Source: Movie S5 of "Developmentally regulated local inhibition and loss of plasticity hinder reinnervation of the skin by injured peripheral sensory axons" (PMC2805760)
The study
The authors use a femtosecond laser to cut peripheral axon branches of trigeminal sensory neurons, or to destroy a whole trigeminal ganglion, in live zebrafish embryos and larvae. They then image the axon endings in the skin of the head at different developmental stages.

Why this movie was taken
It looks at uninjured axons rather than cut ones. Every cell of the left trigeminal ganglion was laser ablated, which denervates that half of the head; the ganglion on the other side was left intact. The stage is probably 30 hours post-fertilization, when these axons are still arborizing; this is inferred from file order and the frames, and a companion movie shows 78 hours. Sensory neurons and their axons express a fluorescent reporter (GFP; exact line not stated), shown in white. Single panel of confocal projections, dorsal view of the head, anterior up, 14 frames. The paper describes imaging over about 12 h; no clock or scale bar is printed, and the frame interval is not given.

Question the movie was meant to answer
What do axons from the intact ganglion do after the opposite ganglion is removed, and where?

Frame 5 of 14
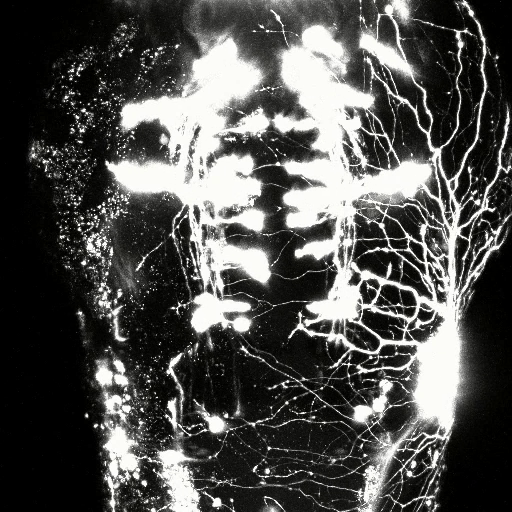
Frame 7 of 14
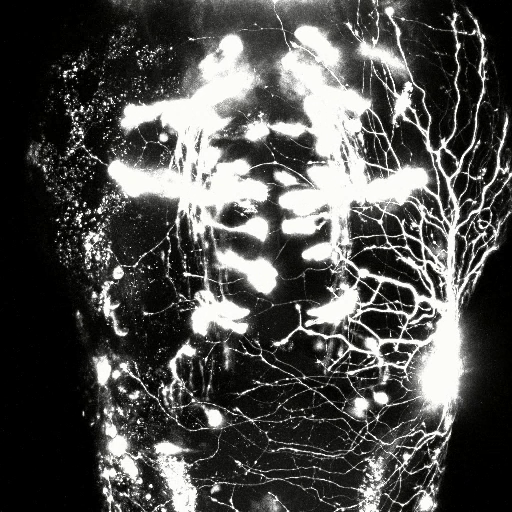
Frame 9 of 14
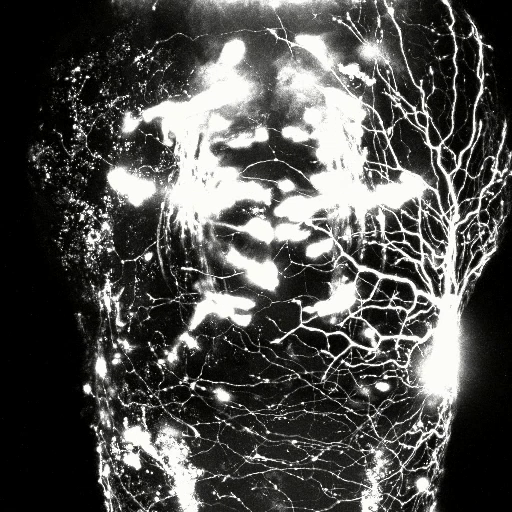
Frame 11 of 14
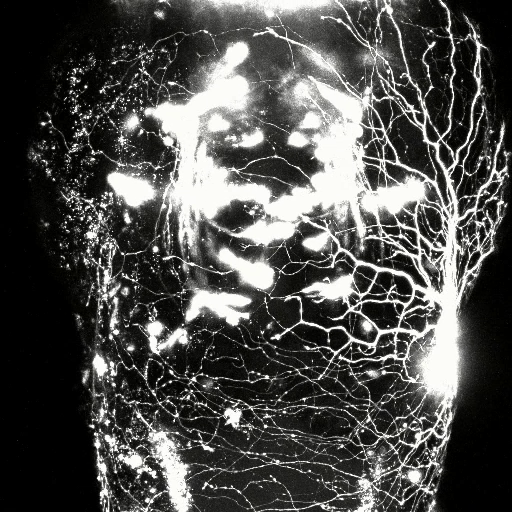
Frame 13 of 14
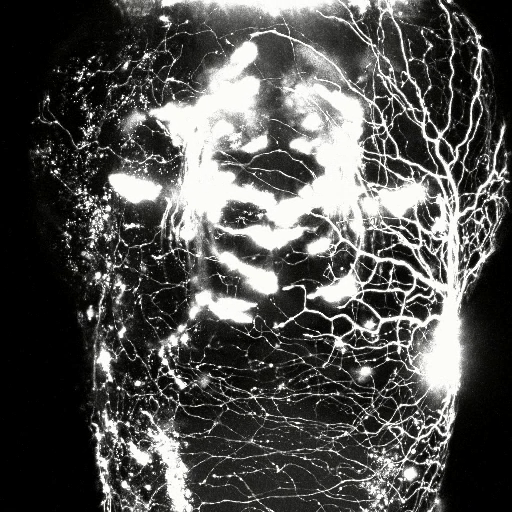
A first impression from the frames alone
Forward-running fibres occupy vacated left skin from a source other than the visible midline crossings. Longitudinal fibres first visible near the hind border extend forward in frames 7-9 and persist. Their course does not fit direct midline entry. Candidate sources are other cranial or anterior trunk sensory neurons, right axons that crossed behind the field, or late-differentiating left trigeminal neurons. In frames 11-14 fine fibres also increase along the right hind margin, so this could be a bilateral developmental arrival instead of an invasion.

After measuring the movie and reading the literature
Fibres along emptied skin have mixed, unproven origin
In one zebrafish embryo, fine nerve fibres appear along the side of the head emptied by destroying a facial sensory ganglion; the first ones enter from behind, but fibres from the other side of the head touch or join all three of the forward strands examined, so a separate source is not shown.

The claim that these fibres have a source other than midline-crossing axons is not shown. The tests it needs, separate labelling of right trigeminal and posterior neurons, a view farther back, and an uninjured sibling, do not exist in this material. Everything below concerns one embryo.

The fibres themselves are real. A fibre is clear at the left hind border by frame 5, beside the ablated ganglion's site by frame 8, and ahead of it by frame 9; strands persist to frame 14. Debris hides the site in frames 3-7, so I checked a window just ahead of it that was nearly clear in frames 4-7. It was dark then and brightened from frame 8 (median 6-8, then 12, 24, and finally 70). Arrival there is not mere unmasking.

Their origin is where the first reading weakens. All three forward strands or inputs examined touch or appear to join fibres running in from the medial side: a branch of an anterior crosser, a diagonal crosser reaching the inner edge, and a fibre meeting the outer strand at y about 390. In frames 11-14 the outer strand is dimmer behind that junction (43-78) than ahead of it (99-159). This favours right trigeminal axons turning along the margin. One fact points the other way: in frame 8 the outer strand already lies behind this junction, before the medial link is visible. It could have come from behind, and its link could be later contact.

I put right trigeminal axons, by visible or out-of-view crossings, at about 50%, and Rohon-Beard or caudal hindbrain skin neurons at about 30%. Such neurons exist nearby at 5 dpf (PMC7607007). A surviving or late left neuron is less likely: a bright body persists at the site, but in frames 13-14 the outer strand passes lateral to it. Whether ablation caused this growth is also open. The intact side has similar longitudinal fibres from the start and gains more.

Two automated tests failed. Path tracing linked every strand to every target, and a continuity tracker scored an empty strip as high as the fibre strip.

The nearest paper is the source itself, which attributes regrowth to the opposite ganglion. Its Figure 3A is this embryo, and A' shows the marginal strands uncommented. The supplement was unavailable and Sagasti 2005 unread. What remains new is small: a longitudinal route with early hind-border entry. It is worth one photoconversion control.

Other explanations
(1) Rohon-Beard or caudal hindbrain skin neurons entering from behind, about 30%. FOR: hind border is occupied first (frame 5), then the site (frame 8), then ahead (frame 9); skin-innervating sensory neurons lie behind, in rhombomeres 7/8 and anterior cord at 5 dpf. AGAINST: no posterior cell bodies seen; late medial junctions on 3 of 3 forward strands or inputs; outer strand dimmer behind its junction.
(2) Surviving or late-differentiating left trigeminal neurons, about 12%. FOR: a bright body persists at about (100,365) in frames 6-14 beside the strands. AGAINST: hind-border fibre is clear earlier; in frames 13-14 the outer strand passes lateral to the body; the paper says every cell was ablated; the body may be debris or a phagocyte.
(3) Other cranial sensory neurons, about 5%: possible, with no direct evidence here.
(4) Debris or unmasking alone, about 3%: contradicted by the clear window at y 322-346.
Separate question of cause: ordinary bilateral growth rather than response to ablation is not excluded. Right hind coverage also rises and the right corridor holds fibres from frame 1; the saturated right ganglion blocks comparison farther forward.

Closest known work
PMC2805760 (opened): nearest; same embryo and experiment, contralateral takeover of vacated skin. Left as new: only the longitudinal marginal route and its early hind-border entry, in 1 embryo. PMC7607007 (passages opened): islet2b+ sensory neurons in rhombomeres 7/8 and anterior cord innervate fin and body-axis skin at 5 dpf; a candidate source, no ablation. PMC8200473 (passages opened): review; trigeminal axons cover head and anterior yolk, Rohon-Beard axons posterior yolk, trunk and fin fold. PMC6415755 (passages opened): other cranial ganglia labelled in a different line. PMC11007315 (search abstract only): spared afferents sprout into denervated mouse skin. Sagasti 2005 (the paper's ref 7) was not read and may already report trigeminal/Rohon-Beard border shifts. PMC3541445 was tried and unavailable.

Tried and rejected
Oriented-ridge coverage: debris keeps the left baseline at 7-27% in the early frames. Margin kymograph: no clean single front. Least-cost tracing: clipped ridge, every path continuous, rejected. Row peaks: useful only at y=500 and 395. Continuity tracker: forward strips failed the null; hind-border strip did rise from 0.26. Posterior neurons as the leading source, my earlier choice, were demoted after the junction at y about 390 was found. No growth speed is claimed: the movie gives no frame interval or scale and debris hides the tip.

